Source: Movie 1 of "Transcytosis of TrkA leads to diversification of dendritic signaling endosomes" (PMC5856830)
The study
The authors culture mouse superior cervical ganglion neurons in microfluidic devices that separate axons from cell bodies, and follow TrkA taken up at distal axons, asking which endosomes carry it and how they behave in axons and dendrites.

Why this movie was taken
It belongs to the live-imaging description of endogenous TrkA. Neurons are from TrkA-FLAG knock-in mice (FLAG on the extracellular part of TrkA), deprived of NGF overnight, then given NGF plus Cy3-coupled anti-FLAG antibody in the distal axon chamber only; washed after 30 min, then imaged by confocal. White signal is the Cy3 antibody, reporting FLAG-TrkA. Single panel: labels mark the distal axon chamber at left and the microgrooves, which lead toward the cell bodies, at right. A colour bar labelled Time is printed; the text does not explain it. The clock runs from 2 s to 8 min 18 s; the interval appears to be about 2 s, though the methods state 1 frame/s. Scale bar 20 µm.

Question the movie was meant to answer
Can individual TrkA-carrying endosomes be followed in living axons, and do they move, and if so how and in which direction?

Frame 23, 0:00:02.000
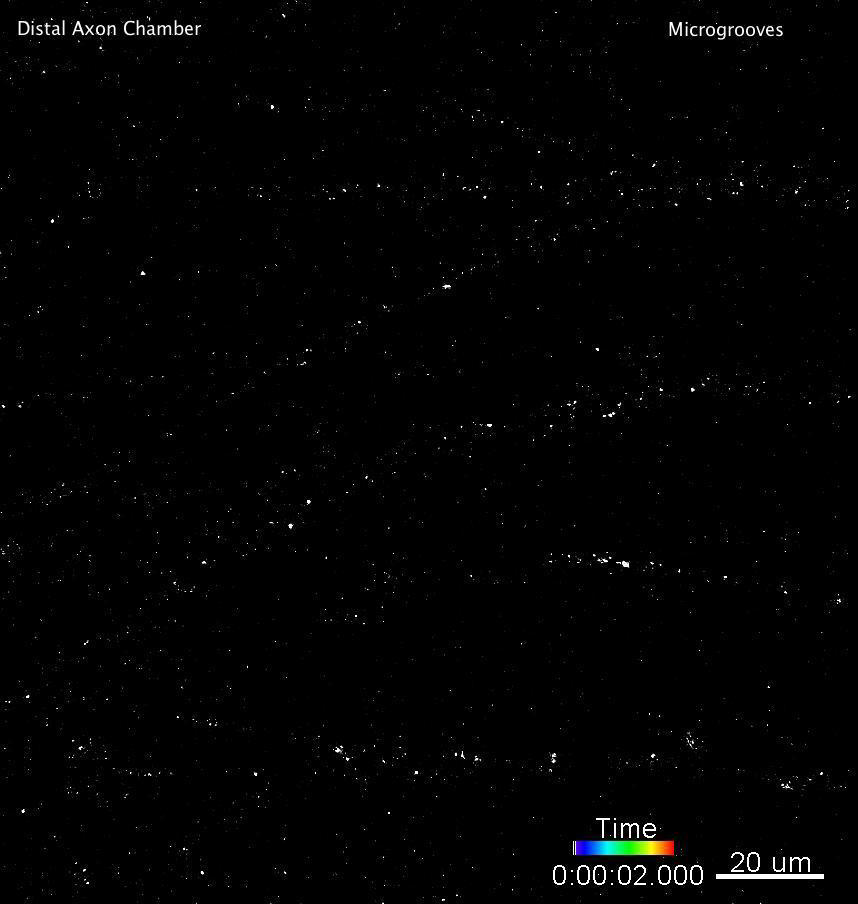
Sympathetic axons survive on NGF from their target tissues. In the device, NGF binds TrkA on the distal axon membrane, and the receptor-ligand complex is endocytosed. Other work shows that some of these endosomes keep signalling while dynein carries them along microtubules to the distant cell body, where they support survival and gene expression (PMC5811214). Overnight NGF deprivation probably let unliganded TrkA build up at the surface, so that NGF would trigger a fairly synchronous round of uptake. Anti-FLAG antibody reached only the distal axons, so it tags TrkA that was exposed there, and any labelled carrier found toward the somata must have come from that end.

At this first time point, TrkA is already concentrated in discrete puncta rather than spread evenly along membrane. Many line up in rows that trace otherwise invisible axons, several converging on the microgrooves. Most puncta are small and faint; a few are brighter or clustered, which could mean larger endosomes, several lying close together, or receptor patches still at the surface, since a wash alone need not remove surface antibody. Isolated specks off the rows are as likely to be detector noise or stray antibody as receptor. Labelled TrkA already lies near the grooves, but one frame cannot tell whether it was transported there or taken up locally. The coming frames test which puncta move, and which way.

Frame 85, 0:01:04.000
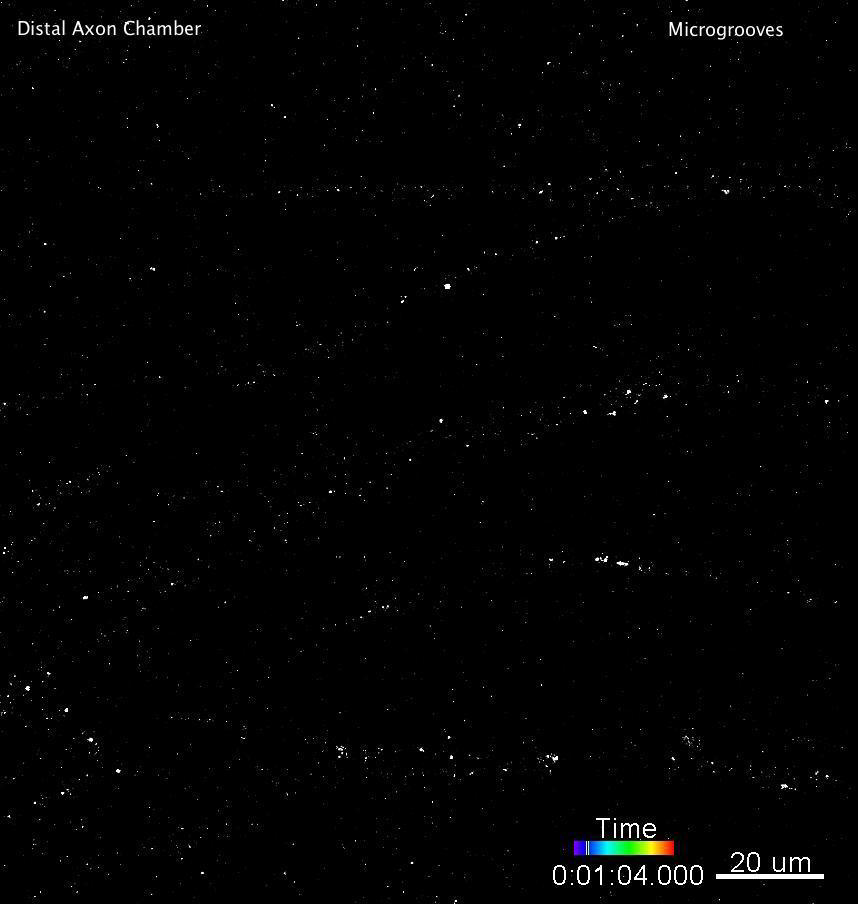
The axons now divide labelled TrkA into a mobile and a stationary population, and the mobile one runs both ways. Near the distal edge, several bright puncta enter after about 40 s and string out along one curved path toward the microgrooves. Earlier, a bright pair on the central axon had already moved ahead in the same direction. These carriers travel at roughly 0.5-1.3 µm/s. Sustained, directed travel at this pace along an axon fits retrograde endosomes pulled by dynein on microtubules, not receptor diffusing in the membrane, but no motor is labelled. The carriers look discrete and probably move independently.

One carrier does the opposite. Within the central bundle a bright punctum moves about 28 µm away from the grooves between 0:02 and 1:02, at nearly 0.5 µm/s, while its neighbours run the other way. Opposite directions side by side rule out sliding of the whole bundle and suggest a kinesin-type motor on that carrier, though its own axon could be shifting.

Meanwhile a bright punctum midway along one axon and clusters near the grooves hold position for the whole minute. They may be paused endosomes, or surface or adherent label.

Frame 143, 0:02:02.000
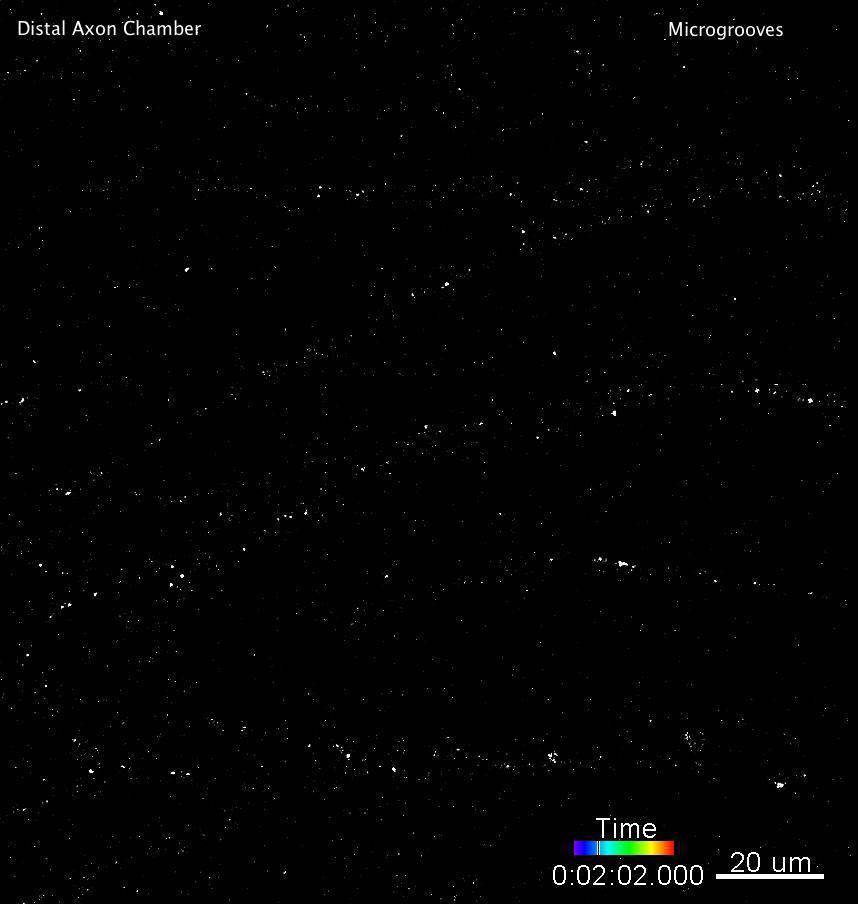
Distal axons keep sending labelled TrkA toward the cell bodies after antibody washout, so a pool bound earlier is still moving in from farther out. New puncta follow the curved path used by the previous group. One can be followed for about 25 µm between 1:14 and 2:02, at 0.4-1 µm/s before slowing to roughly 0.2 µm/s. On the central axon, another carrier advances into the microgroove side at about 0.5-0.7 µm/s.

Mobile and stationary may be states rather than fixed classes: a punctum in the upper distal region holds position until about 1:33, creeps some 6 µm toward the grooves, then stalls again. Such go-and-pause motion suits a dynein-driven endosome that loses its grip, meets an obstacle or is opposed by kinesin, though none of these is visible here. The bright mid-axon punctum and the groove-side clusters still barely move, so adherent or surface label remains possible for them.

A minority keeps moving outward. The anterograde carrier in the central bundle continues for about 8 µm by 1:40, slowing to 0.2 µm/s, and a punctum near the distal margin creeps some 6 µm outward at 0.13 µm/s until it leaves view by about 1:55. Creep this slow could be a weakly driven carrier or a local shift of the axon.

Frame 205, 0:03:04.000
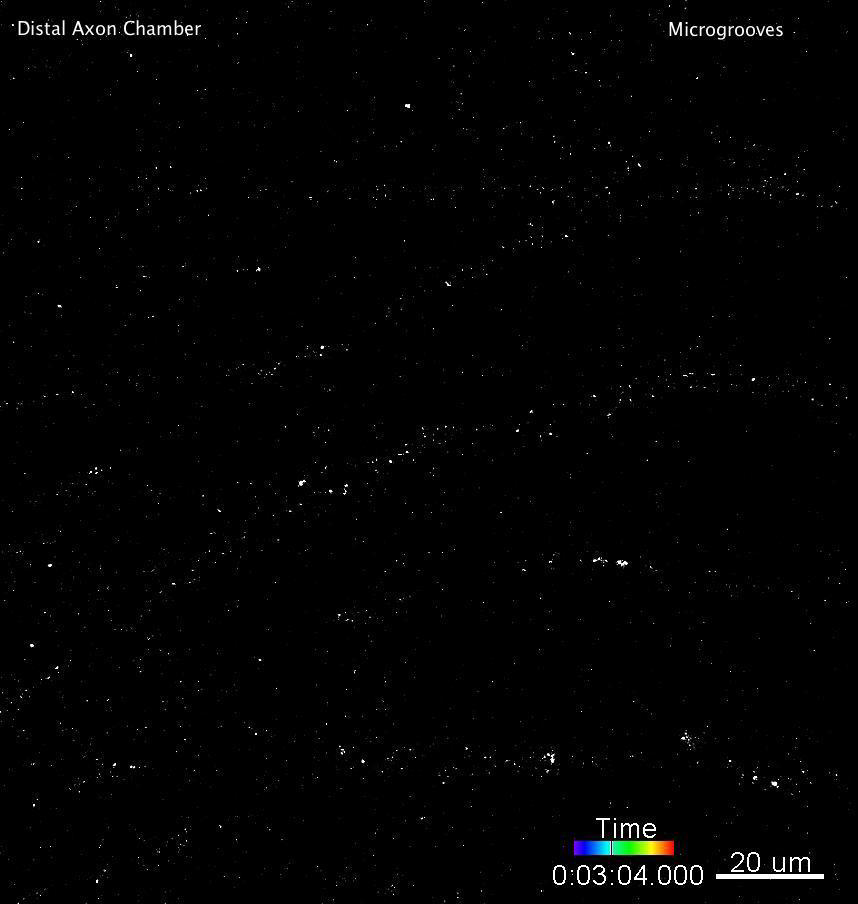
Paused TrkA carriers can restart, which strengthens the view that mobile and stationary are states. The punctum that had stalled in the upper distal region stays put until about 2:30, then moves roughly 13 µm toward the microgrooves at about 0.4 µm/s, with no sustained backward movement. That slow but directed pace could mean intermittent dynein engagement, drag or frequent brief pauses.

A restart need not be retrograde. On the central axon, a long-stationary bright punctum comes apart after about 2:40: one part moves about 12 µm away from the grooves by 3:00, near 0.6 µm/s, while a dimmer part stays at the site. Two carriers parked together, one then taken by a kinesin-type motor, is the simplest reading; fission would look similar. Fixed surface or adherent label should not do this. On the upper axon near the grooves another punctum moves some 12 µm outward between 2:04 and 2:35.

Retrograde traffic still dominates. On the lower axon a bright carrier covers about 65 µm between 2:22 and 3:04, close to 1.6 µm/s, and runs straight through the position of a persistent groove-side cluster, so that site does not block the axon. The clusters themselves remain in place.

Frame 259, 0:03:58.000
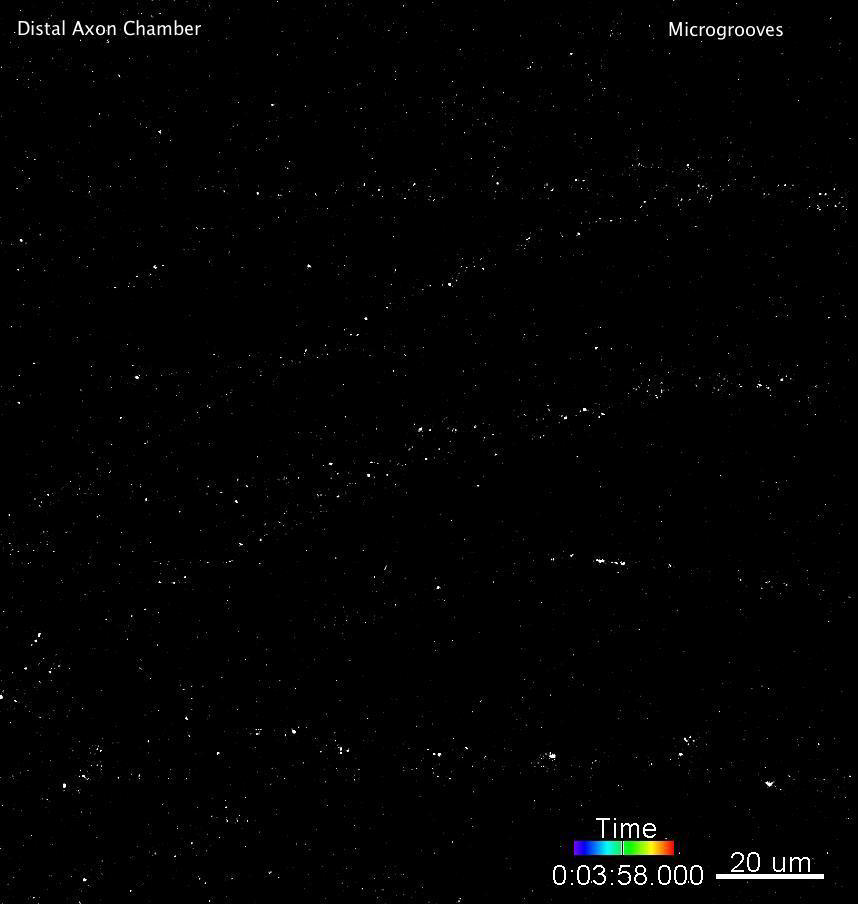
TrkA carriers continue to alternate between runs and pauses, and one even reverses. On the central axon, the punctum that had moved away from the grooves goes on doing so until about 3:15, returns some 10 µm toward them by 3:35, then backs off by about the same distance by 3:55. Switching on one track within seconds suggests that dynein and a kinesin-type motor ride the same endosome, though neither is labelled.

The upper distal punctum, followed since its stall, advances another 9 µm or so toward the microgrooves, about 6 µm of it between 3:13 and 3:31, and then almost stops. Its slow average of about 0.2 µm/s comes at least partly from pausing, which fits intermittent motor engagement better than uniform drag.

Another group enters the curved distal path by 3:31; its lead punctum averages about 1 µm/s until 3:58. Labelled TrkA is thus still arriving from farther out. On the lower axon, a bright punctum arrives at about 3:20 and then parks.

The bright punctum on the upper diagonal axon stays put, and the groove-side clusters keep their places while transport continues elsewhere, so their arrest is local rather than a general transport failure.

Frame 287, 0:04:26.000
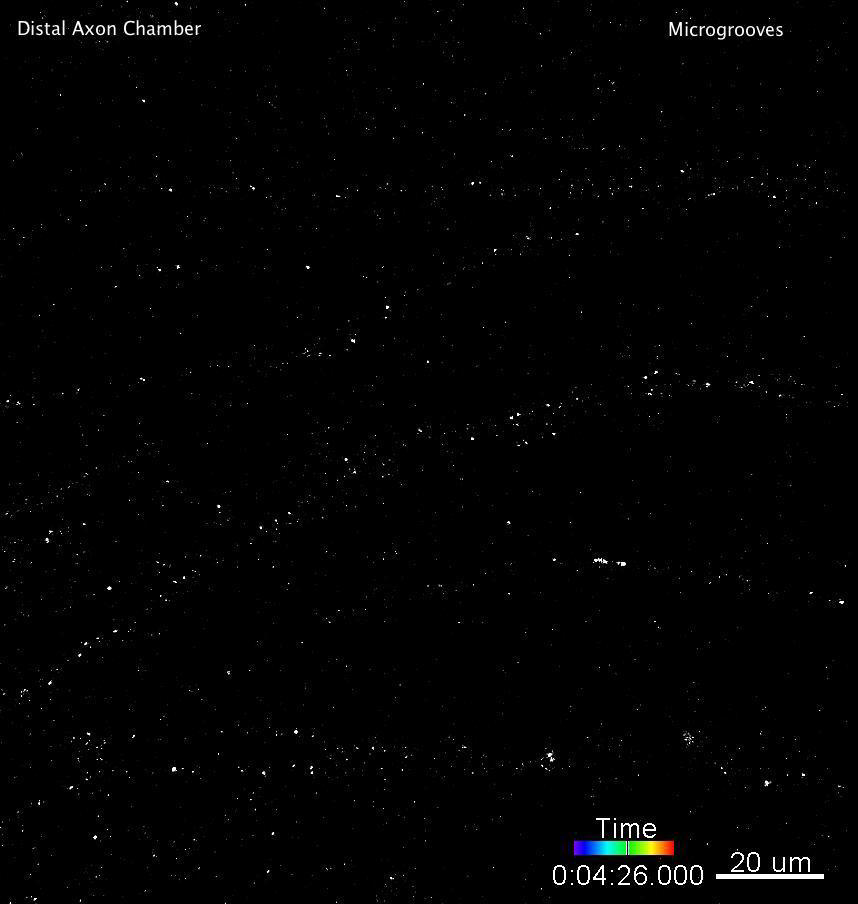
Long-parked TrkA now leaves, and some of it goes the wrong way for a survival signal. On the central axon the part left behind at the long-occupied site moves about 9 µm away from the grooves between 3:58 and about 4:15, near 0.5 µm/s, and parks again, leaving the old site empty. The bright punctum on the upper diagonal axon loses most of its signal from about 4:00, so it was not fixed label; just distal to it a punctum creeps some 7 µm outward by 4:26, at about 0.25 µm/s. Whether that punctum came from the bright one is unclear. Kinesin outcompeting dynein could drive both outward movements.

Most axonal carriers still run toward the cell bodies, each at its own pace. One bright punctum can be matched along the curved path for about 30 µm. It averages roughly 1 µm/s, nearly pauses around 4:03-4:07, then resumes at about 1 µm/s or more. On the lower axon another advances more evenly, about 15 µm at 0.6 µm/s. These differences fit endosomes with separately engaged motor teams rather than bulk flow, though no motor is labelled. A fresh string enters the distal path by 4:26, so supply from farther out continues. The groove-side clusters stay put.

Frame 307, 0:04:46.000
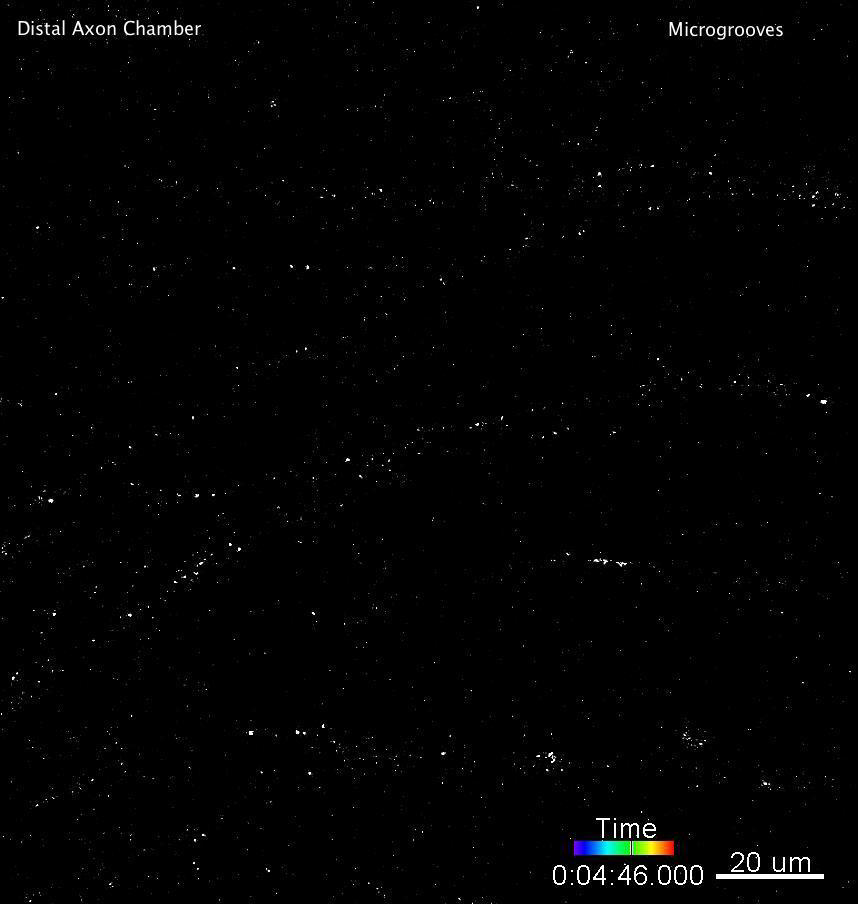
Axons keep carrying individual TrkA puncta toward the cell bodies, and neighbouring carriers still differ in state. On the upper axon, one carrier covers about 20 µm in 20 s, roughly 1 µm/s, and ends within a few micrometres of a bright punctum that has barely moved. A shared membrane flow would be expected to move both, so separate motor engagement on each endosome remains the better explanation.

On the lower axons, a bright punctum travels about 16 µm, fastest at around 1 µm/s near 4:29-4:36 and then closer to 0.5 µm/s. It shifts obliquely from one row of puncta to a parallel row. It probably follows a branch or a crossing axon in the bundle, but the unlabelled axons cannot show which. Another carrier seems to reach the curved distal path from the side, then slows after 4:39.

The groove-side clusters hold their places and their signal. The outward creep on the upper diagonal axon gains support: the same punctum moves a further 7-8 µm away from the grooves by 4:35, now near 0.8 µm/s, against oncoming retrograde traffic in the same bundle.

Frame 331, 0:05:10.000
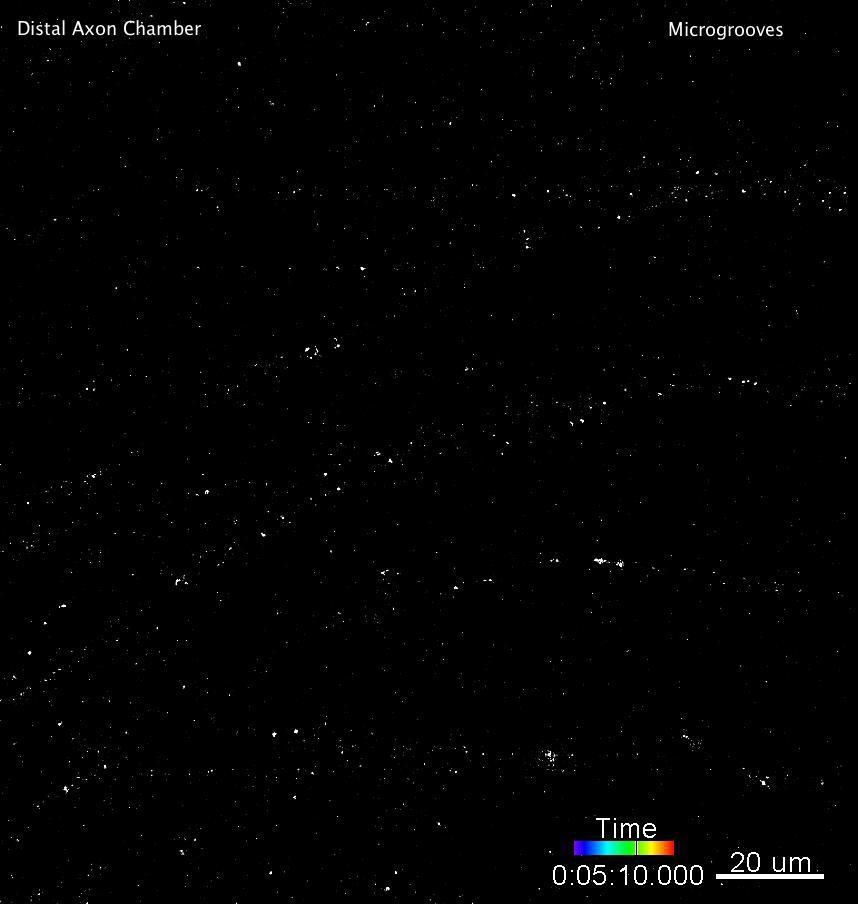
TrkA carriers on the same axon still set their own pace, so spacing between them changes. On the lower axon, a bright punctum moves about 2.5 µm toward the grooves by 4:50, then only creeps, roughly halving its distance to another that barely shifts. Local differences in dynein engagement, or an obstacle holding the front carrier, could explain this; nothing shows that they fuse.

On the upper horizontal axon, a small group advances more steadily. Its provisionally matched leader covers about 10 µm at an average of 0.4 µm/s, faster after 5:06.

Two puncta also advance along the axon leading to the persistent groove-side cluster, a stretch that carried little label before. They probably move near 1 µm/s, and their arrival will test whether that site blocks traffic. Bright carriers still enter the curved distal path, so supply from farther out continues after washout. The groove-side clusters stay put, and no anterograde run is clear.

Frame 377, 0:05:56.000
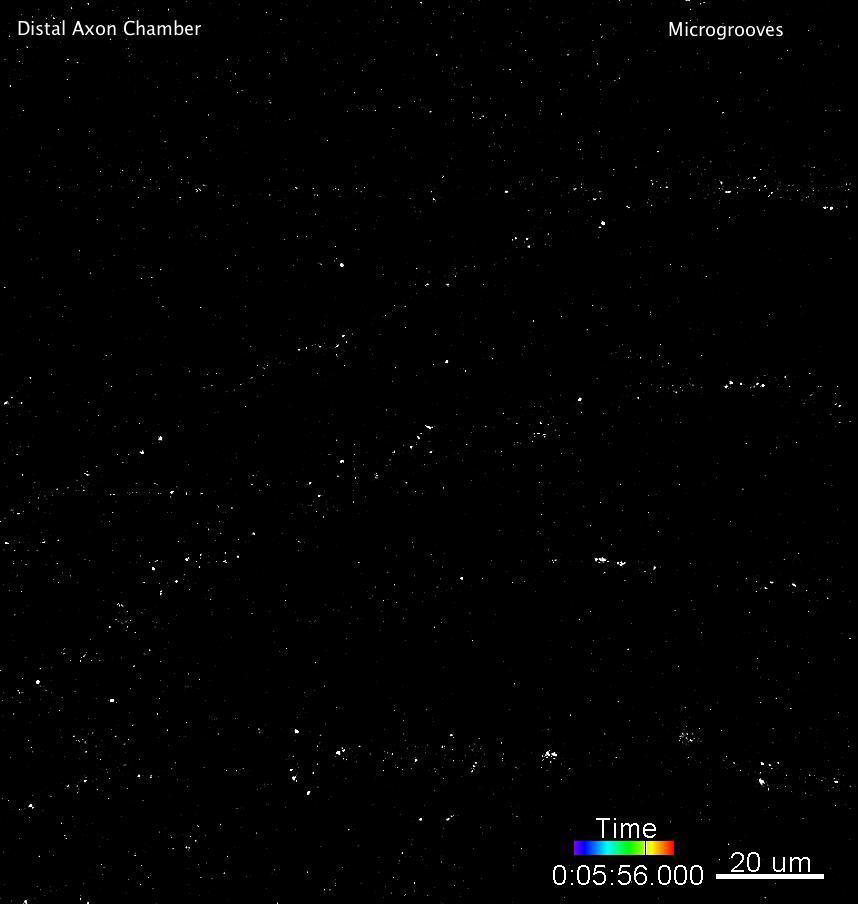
Axons now carry TrkA fast in both directions. On the upper axon a bright punctum comes out of the microgroove side at about 5:26 and moves about 48 µm toward the distal end by 5:56, averaging 1.6 µm/s. Such a long, rapid run against the main traffic is expected of a kinesin-driven carrier and cannot be axon drift, though no motor is labelled.

Carriers also pass one another, so a stalled endosome need not block the traffic behind it. On the lower axon, the trailing punctum meets the parked one around 5:25. One then advances about 8 µm by 5:56, while another stays at the meeting point. Overtaking on a different microtubule, or in a neighbouring axon of the bundle, is the simplest reading; the two could have swapped roles, but fusion now looks unlikely.

Behind them, a bright carrier covers 40 µm in 46 s, at about 0.9 µm/s with no obvious long pause. Near the distal edge, one of two close puncta stalls while the other leaves toward the grooves. On the upper diagonal axon paused carriers are released after 5:18.

The pair approaching the groove-side row is lost among it, but two puncta emerge on its cell-body side from about 5:34 and run on near 1.1 µm/s. Traffic probably passes through, and the row persists.

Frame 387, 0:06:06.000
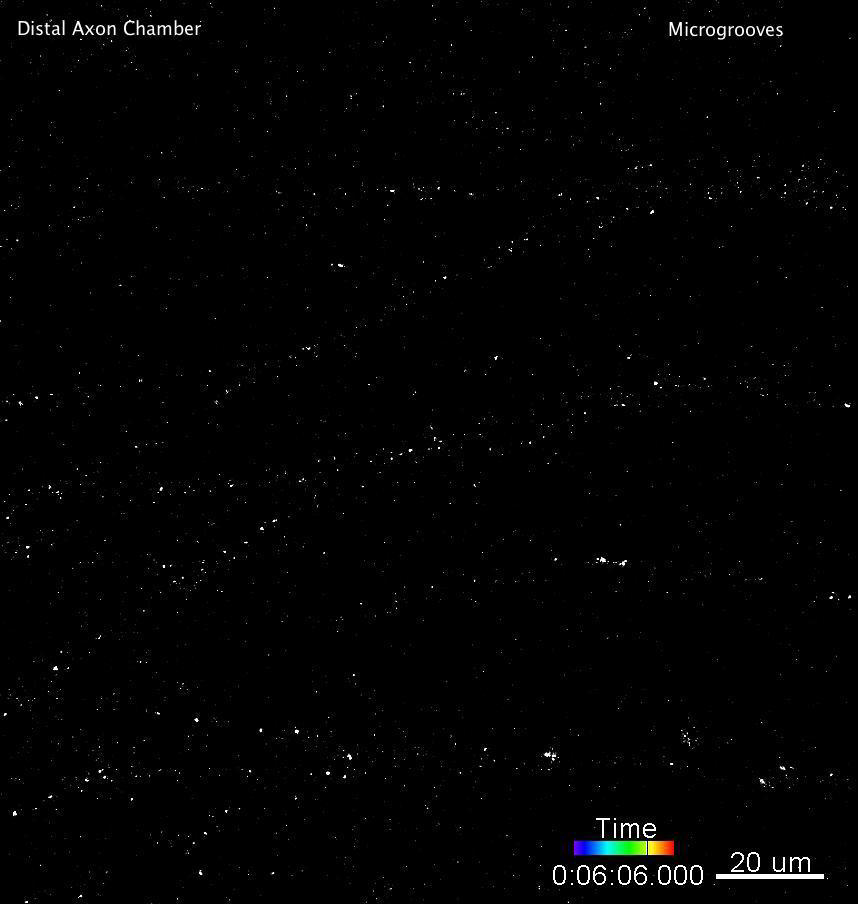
Distal axons switch individual TrkA carriers between pause and rapid travel within seconds. Near the distal edge, a bright punctum, probably the one that stalled earlier, holds its place until 6:04 and by 6:06 has advanced about 4 µm toward the grooves. A restart near 2 µm/s suggests abrupt motor engagement, perhaps dynein regaining its track, rather than a slow drift of the axon.

Ahead of it, another carrier provisionally covers about 16 µm in 10 s, roughly 1.6 µm/s and above most earlier averages. Around 6:01 it sits beside a second punctum, which then lags while the first runs on. It may have overtaken a slower endosome, but separation of two overlapping carriers, or fission, would look similar.

On the upper axon the fast anterograde carrier keeps going, about 20 µm farther toward the distal end at 2 µm/s. It matches the fastest retrograde carriers, so outward TrkA is not confined to slow creeping. On the central axon at the groove side, the bright row thins out after 5:59, probably as carriers move deeper into the grooves. The persistent groove-side clusters remain.

